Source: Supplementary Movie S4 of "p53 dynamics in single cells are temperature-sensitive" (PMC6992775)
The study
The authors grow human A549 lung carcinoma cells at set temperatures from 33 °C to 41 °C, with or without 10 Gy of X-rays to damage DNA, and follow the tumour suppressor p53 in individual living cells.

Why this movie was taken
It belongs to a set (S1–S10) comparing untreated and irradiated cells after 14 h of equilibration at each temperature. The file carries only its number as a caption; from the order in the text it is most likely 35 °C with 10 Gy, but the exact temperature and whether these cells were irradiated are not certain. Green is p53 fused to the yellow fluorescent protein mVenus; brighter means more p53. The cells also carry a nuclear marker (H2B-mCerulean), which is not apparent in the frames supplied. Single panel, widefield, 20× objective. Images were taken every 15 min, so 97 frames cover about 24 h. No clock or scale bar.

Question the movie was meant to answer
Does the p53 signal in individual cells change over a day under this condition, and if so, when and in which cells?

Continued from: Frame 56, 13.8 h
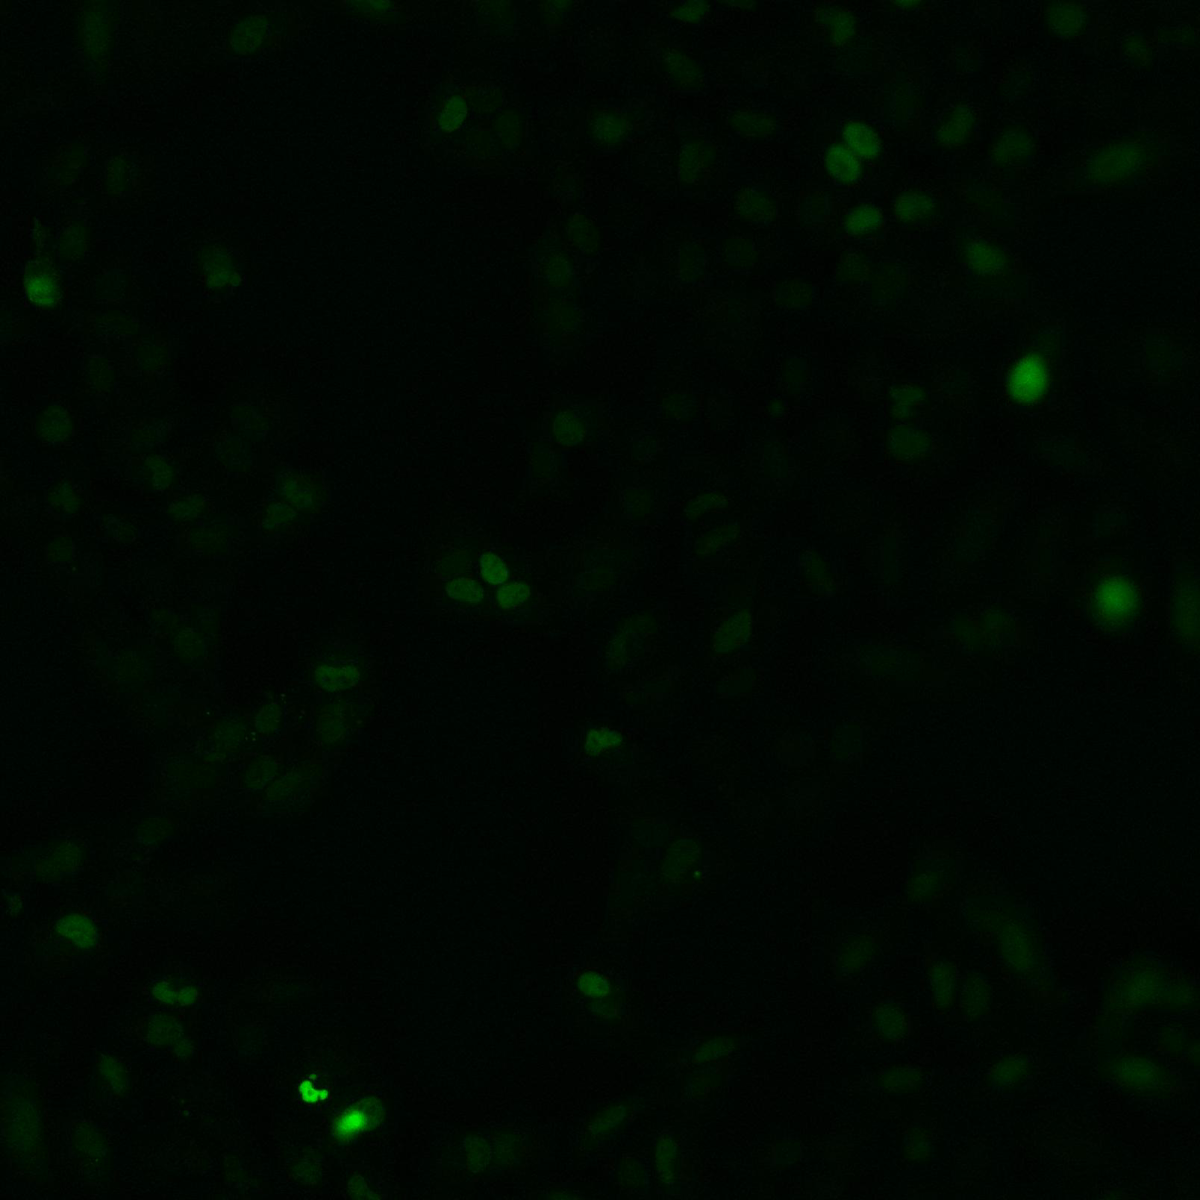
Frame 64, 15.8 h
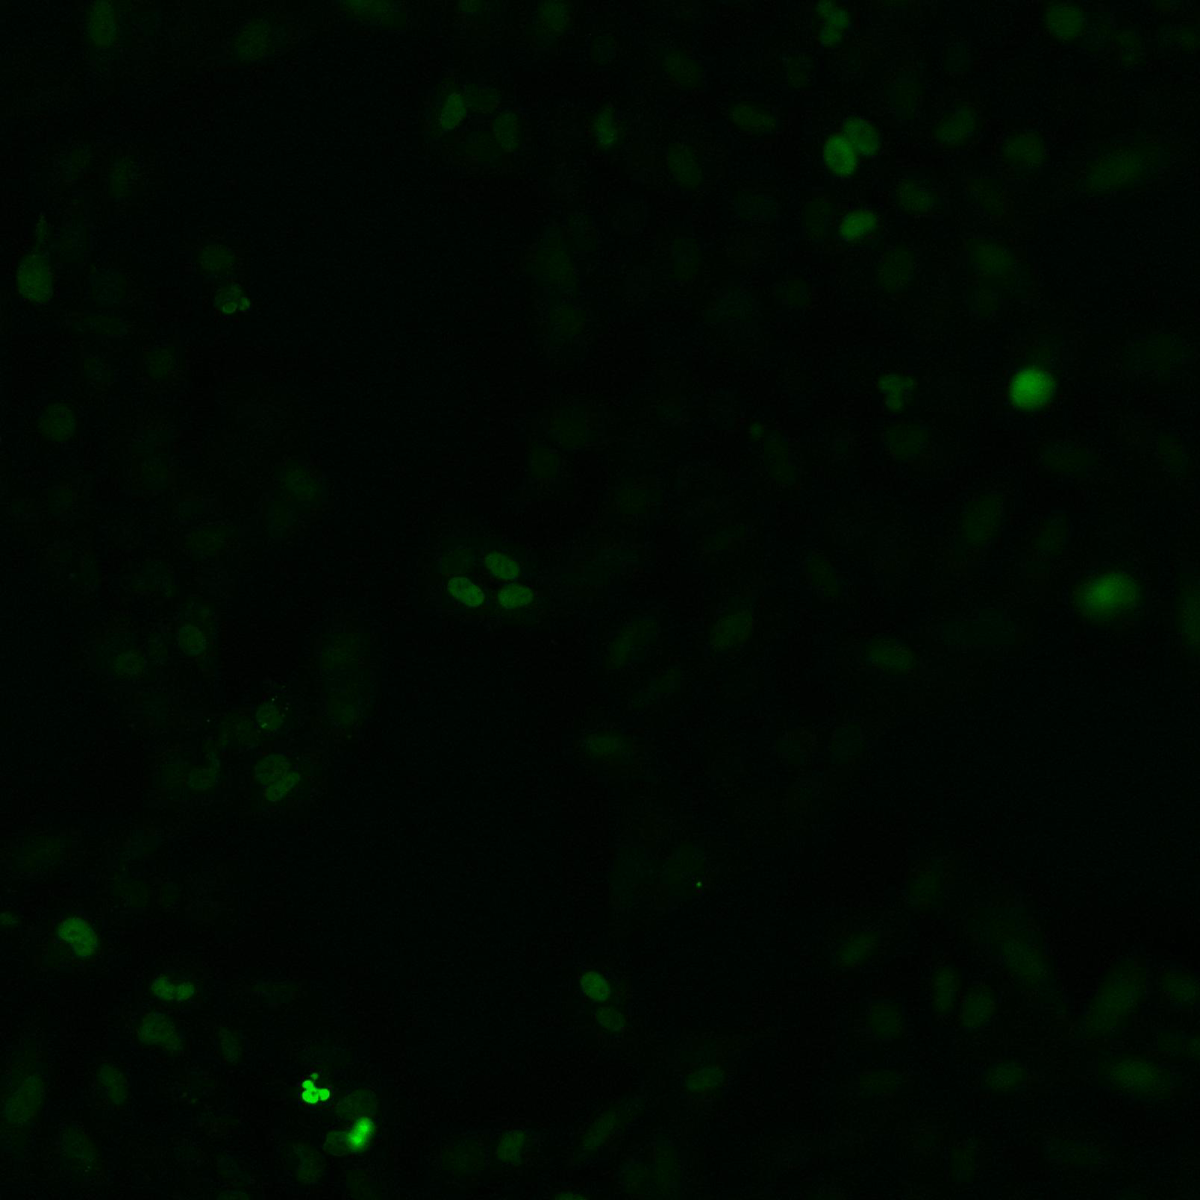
P53 falls into a third low by about 15.8 h, with roughly half of followed nuclei losing it and 30% gaining. Even the bright sisters now differ: the upper one dims while the lower stays bright, and of the pair below them only one keeps its level. This weakens my idea that shared inherited damage keeps the sisters high together. p53 also falls in the long upper-right nucleus and the crescent-shaped pair of the central cluster. It builds instead in two nuclei left of the lower rounded cell and in the dim neighbour of a bright nucleus near the bottom. MDM2-driven removal probably dominates in most cells, with timing increasingly spread between them.

The bilobed nucleus in the lower chain fades by about 15 h, and the lobed nucleus beside the central gap by 15.5 h. Both lose their outlines, through lost p53, defocus or both.

In the isolated pair to the right of the upper left-hand chain, the lower nucleus fragments: by 14.5 h small, bright round bodies stud the edge of a dimmer mass, and they persist. This fits another cell dying by apoptosis, while its partner stays intact.

The apoptotic-like beads in the bottom row persist. The smooth remnant stays bright, now wedged between two nuclear outlines; attachment or engulfment remains possible.

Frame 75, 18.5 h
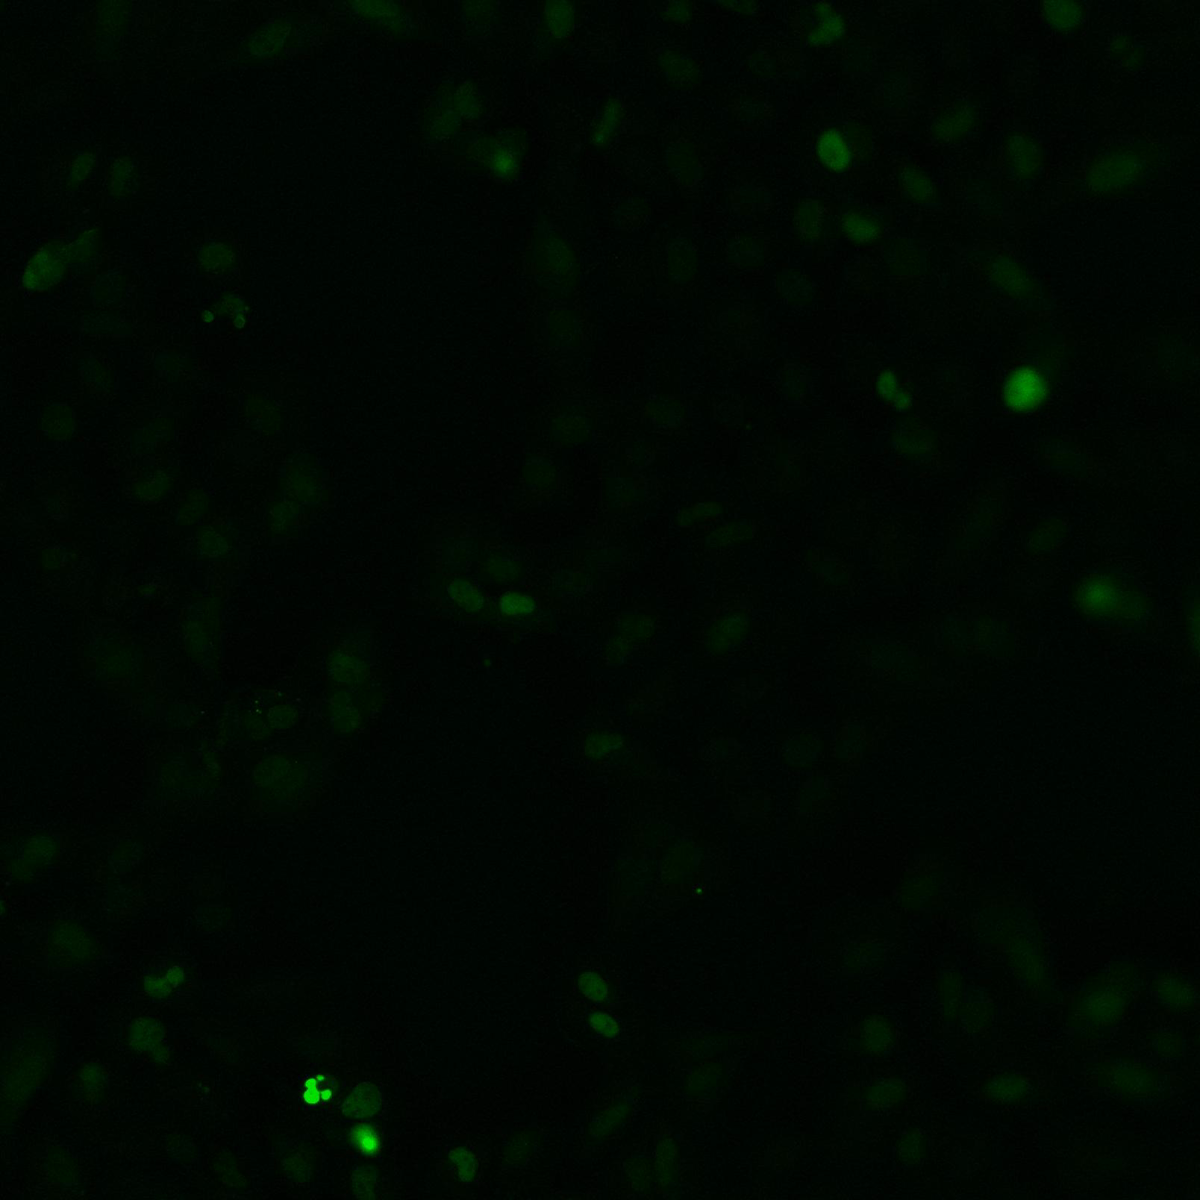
P53 rises a fourth time, weakly, and falls again. The crest comes at about 17.0 to 17.2 h and is clearest in the left-hand chain, where more than half of followed nuclei gain p53 before losing it. Elsewhere gains and losses nearly cancel, as expected if cells still pulse but no longer together. The dimmer bright sister loses most of its p53 by about 17.5 h while the other climbs to a high level, so inherited damage or expression does not keep them matched. In the central cluster, the upper nucleus fades by about 17 h and the left one follows by 18.5 h, while the right one persists. The dim neighbour in the pair near the bottom keeps gaining p53 until it matches its partner. MDM2 feedback is probably at different stages in these neighbours. The bean-shaped lower-left nucleus also fades.

In the upper-left group, a compact bright spot appears between 18.2 and 18.5 h, too abrupt for ordinary p53 induction; early mitotic rounding or death is likelier. The fragmented nucleus beside the left-hand chain stretches into a dim arc with small bright bodies at its ends.

The apoptotic-like beads persist, but the smooth remnant now lies outside the neighbouring oval nucleus, giving less support for engulfment.

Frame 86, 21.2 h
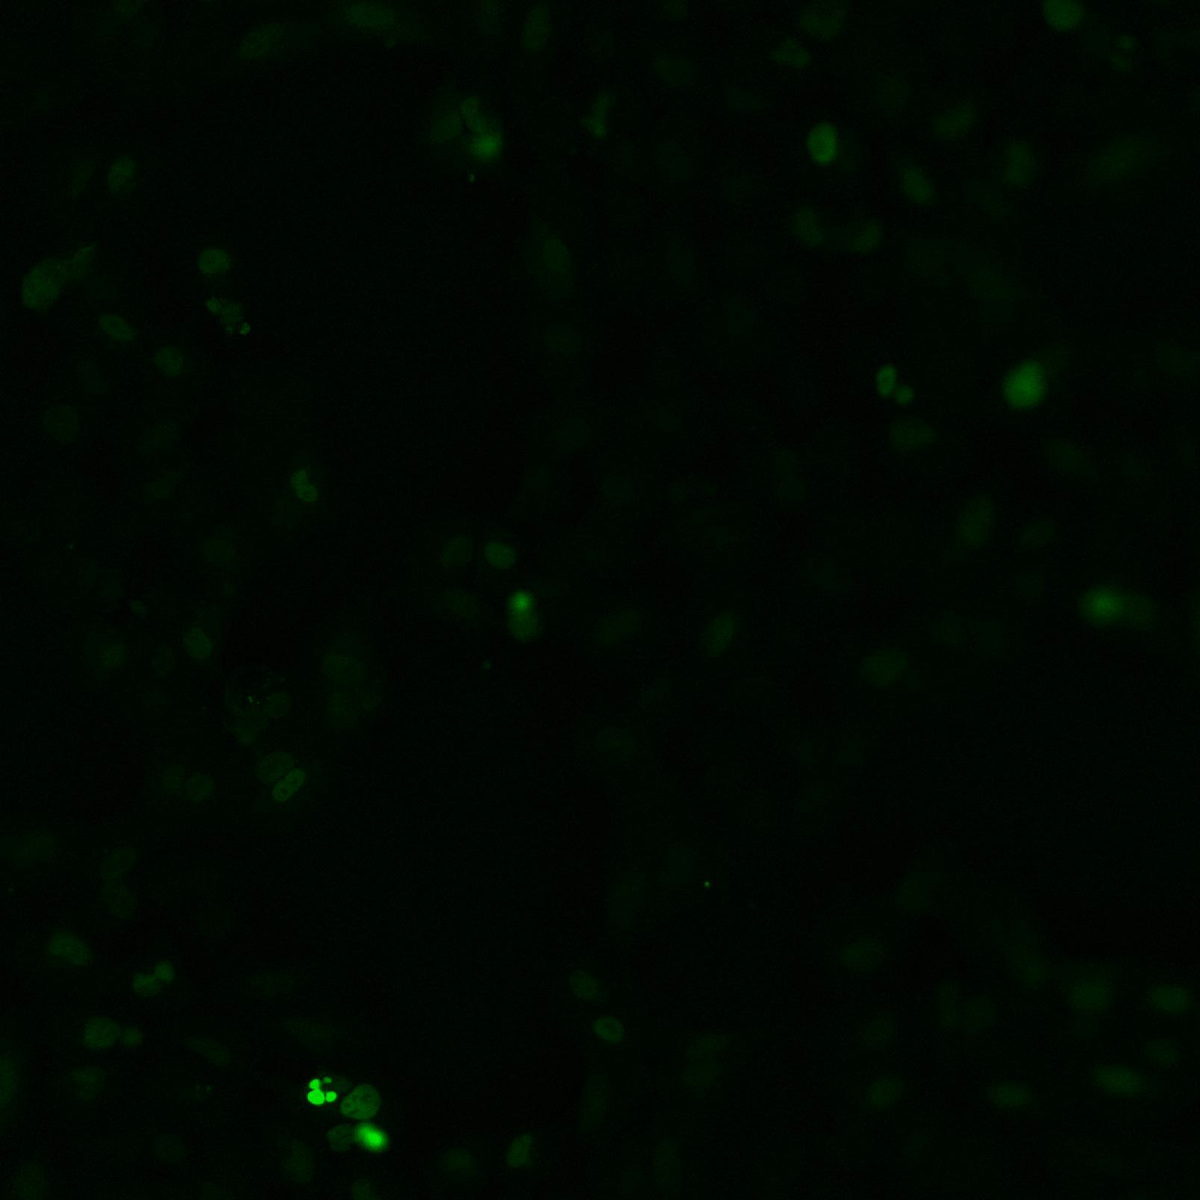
P53 is now falling in most regions, including several cells that had stayed high the longest; half of followed nuclei lose p53 and under a quarter gain it. The matched pair near the bottom fades together, the upper nucleus further. The long upper-right nucleus and the bright member of the pair below the sisters also decline, and the remaining bright sister dims slightly. MDM2-driven removal is probably dominating there, perhaps as repair lowers the damage signal, although bleaching could add to a slow shared loss. A few cells still pulse: p53 builds in two nuclei left of the lower rounded cell, and a narrow nucleus in the lower left-hand chain brightens by 20.2 h, after earlier bright spells near 12 and 16 to 17 h.

The last bright cell of the central cluster changes abruptly between 20.0 and 20.2 h: its elongated nucleus becomes a compact bright spot beside a dimmer body and stays so for an hour. This fits contraction or early death better than p53 induction, though mitotic rounding is possible.

In the upper-left group, the similar spot turns into an irregular bright mass without dividing, and a small bright body lies below it from about 20.2 to 20.8 h. This favours blebbing and death. The bead-like remnants persist, so neighbours are not clearing them quickly.

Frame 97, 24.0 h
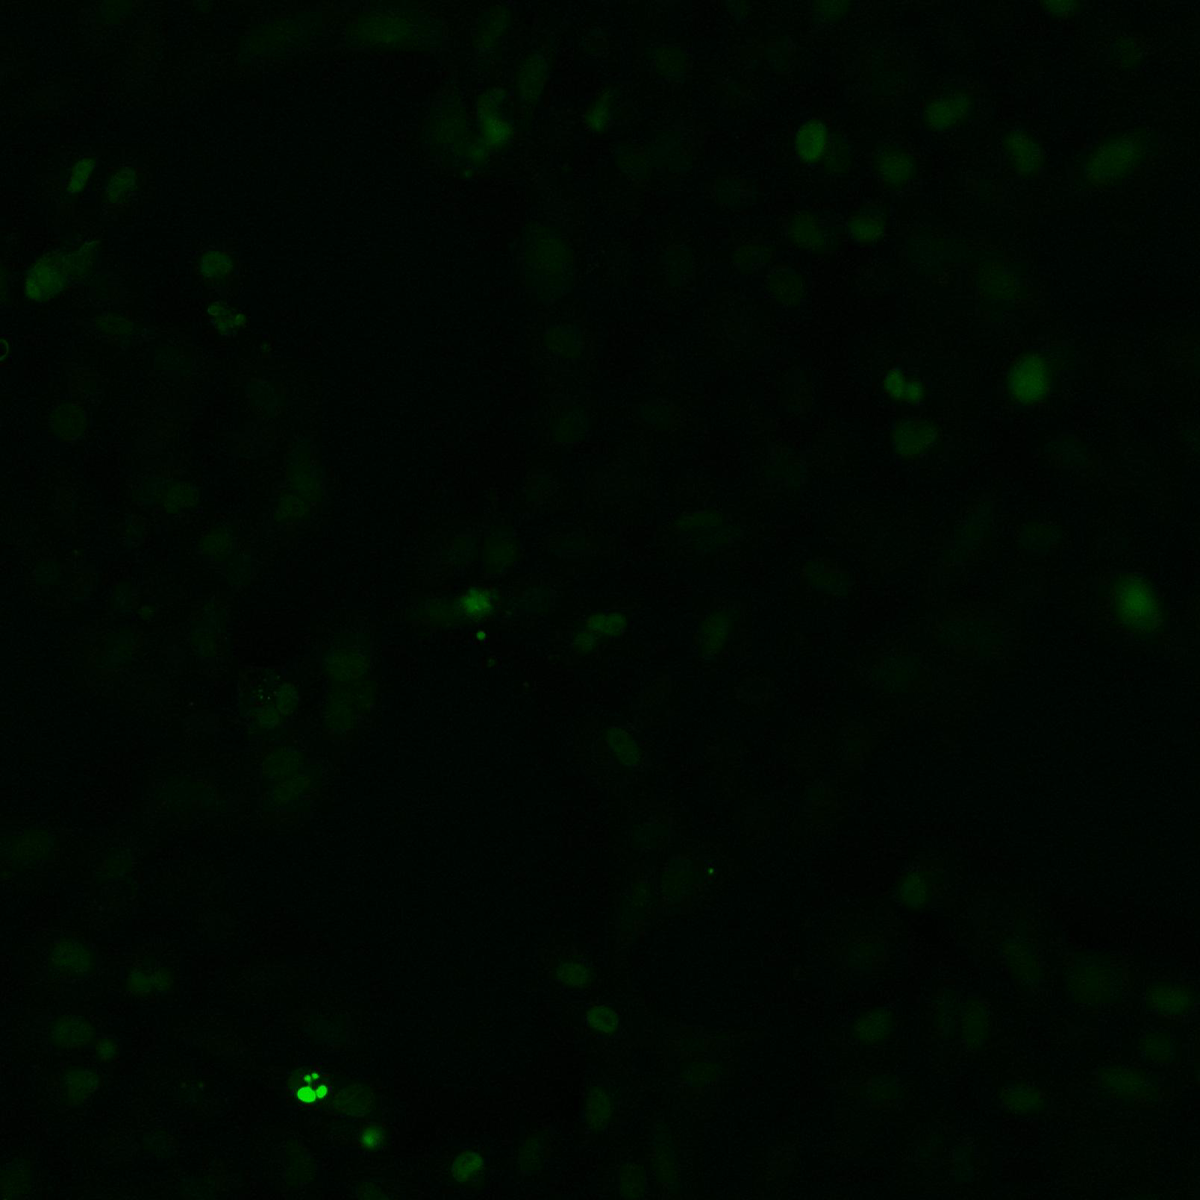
P53 is climbing again in several upper-right cells while it drops in the left-hand chain, so the day ends with these regions out of phase. The long upper-right nucleus, which was fading at 21.2 h, recovers modestly, and two nuclei below the remaining bright sister also gain. That sister stays high. In the left-hand chain, p53 passes a faint crest near 22 h and then falls; a lobed nucleus and the narrow one below it dim mostly by 22.2 h. Renewed stabilisation and MDM2-driven removal probably explain the opposing changes, though blurring exaggerates the losses. Across the field p53 is now low, close to where it began, so late pulses are weak as well as scattered.

The contracted cell of the central cluster becomes irregular and sheds a small bright body by about 22.5 h, without dividing into two. This favours blebbing and death over mitosis. The contracted mass in the upper-left group likewise stays irregular and undivided, with a small body still beside it. In the bottom row, the smooth remnant shrinks and dims after 22.5 h, probably as it loses or degrades reporter, while the apoptotic-like beads remain intense within a faint round outline.

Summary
These A549 cells set nuclear p53 by balancing continuous synthesis against MDM2-driven destruction. DNA damage signalling slows destruction; p53 then induces MDM2, which pulls it down again. This circuitry is known from other work: the movie reports only p53-mVenus, so MDM2 activity is inferred.

p53 starts low in most cells and rises in about 85% of followed nuclei to a shared crest near 2.8 h, typically 1.7-fold. It falls to a low at 5.0–5.5 h, then crests again near 8, 12.8 and 17 h, lower and less synchronised each time, before declining to 24 h. Individual nuclei drift out of step with this rhythm. An adjacent bright pair, possibly sisters, varies independently; one member loses most of its p53 between about 15 and 18 h.

Several cells apparently die. Beside a bright lobed nucleus in the bottom row, neighbouring lobes contract into a smooth body at 10.0 h, and the lobed nucleus becomes bright beads. A nucleus beside the left-hand chain fragments at 13.8–14.5 h. Cells in the upper-left group and central cluster contract abruptly at 18.2–18.5 and 20.0–20.2 h.

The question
Yes. p53 changes repeatedly over the day in most cells, as pulses that begin together and gradually lose synchrony. Tracked nuclei show a median of 4.75 h between peaks (middle half 4.5–5.25 h), somewhat shorter than the roughly 5.5 h average reported for mammalian cells (PMC11965341). Loss of synchrony after a shared first pulse also occurs in other damaged cells (PMC11965341). Some nuclei instead stay high for many hours, including the bright pair and a rounded upper-right cell that climbs about eightfold from 5 to 10.5 h. A static bright speck shows no matching focus cycle, although local defocus still limits individual traces.

Companion movies S1, S3 and S5 lack the shared early rise, whereas S2 and S6 show it strongly. This movie therefore behaves like an irradiated sample, but the labels are inferred and one movie per condition cannot measure variability.

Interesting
1. The rhythm may quicken with warmth. The median time between peaks is 5.75 h in S2, 4.75 h here and 4.25 h in S6, which would be the irradiated series from cooler to warmer if the movies follow the text. Faster synthesis, degradation and feedback could do this. The trend is clear in these three movies; the temperature assignment is inferred. Confirmed labels, replicates and H2B-tracked traces would test it.

2. Grouped nuclei differ in p53. In the central four-nucleus group and an upper group, nuclei of unequal brightness seem to share one faint outline (9.8 and 15.8 h). Later only one central nucleus becomes a compact contracted body while the others remain, which favours separate cells over one multinucleate cell. A membrane marker with confocal imaging would tell.

3. Dead cells may meet different fates. The round dying cell's remnant merges with a migrating neighbour at 9.8–10.2 h and leaves with it, which suggests engulfment; normal tissue cells can act as non-professional phagocytes (PMC6695441). The bottom-row beads instead stay bright from about 13.8 to 24.0 h, either uncleared or inside a cell where mVenus resists degradation. The merging and persistence are clear; engulfment is not. Membrane and lysosome markers with a caspase reporter would distinguish these possibilities and confirm apoptosis.

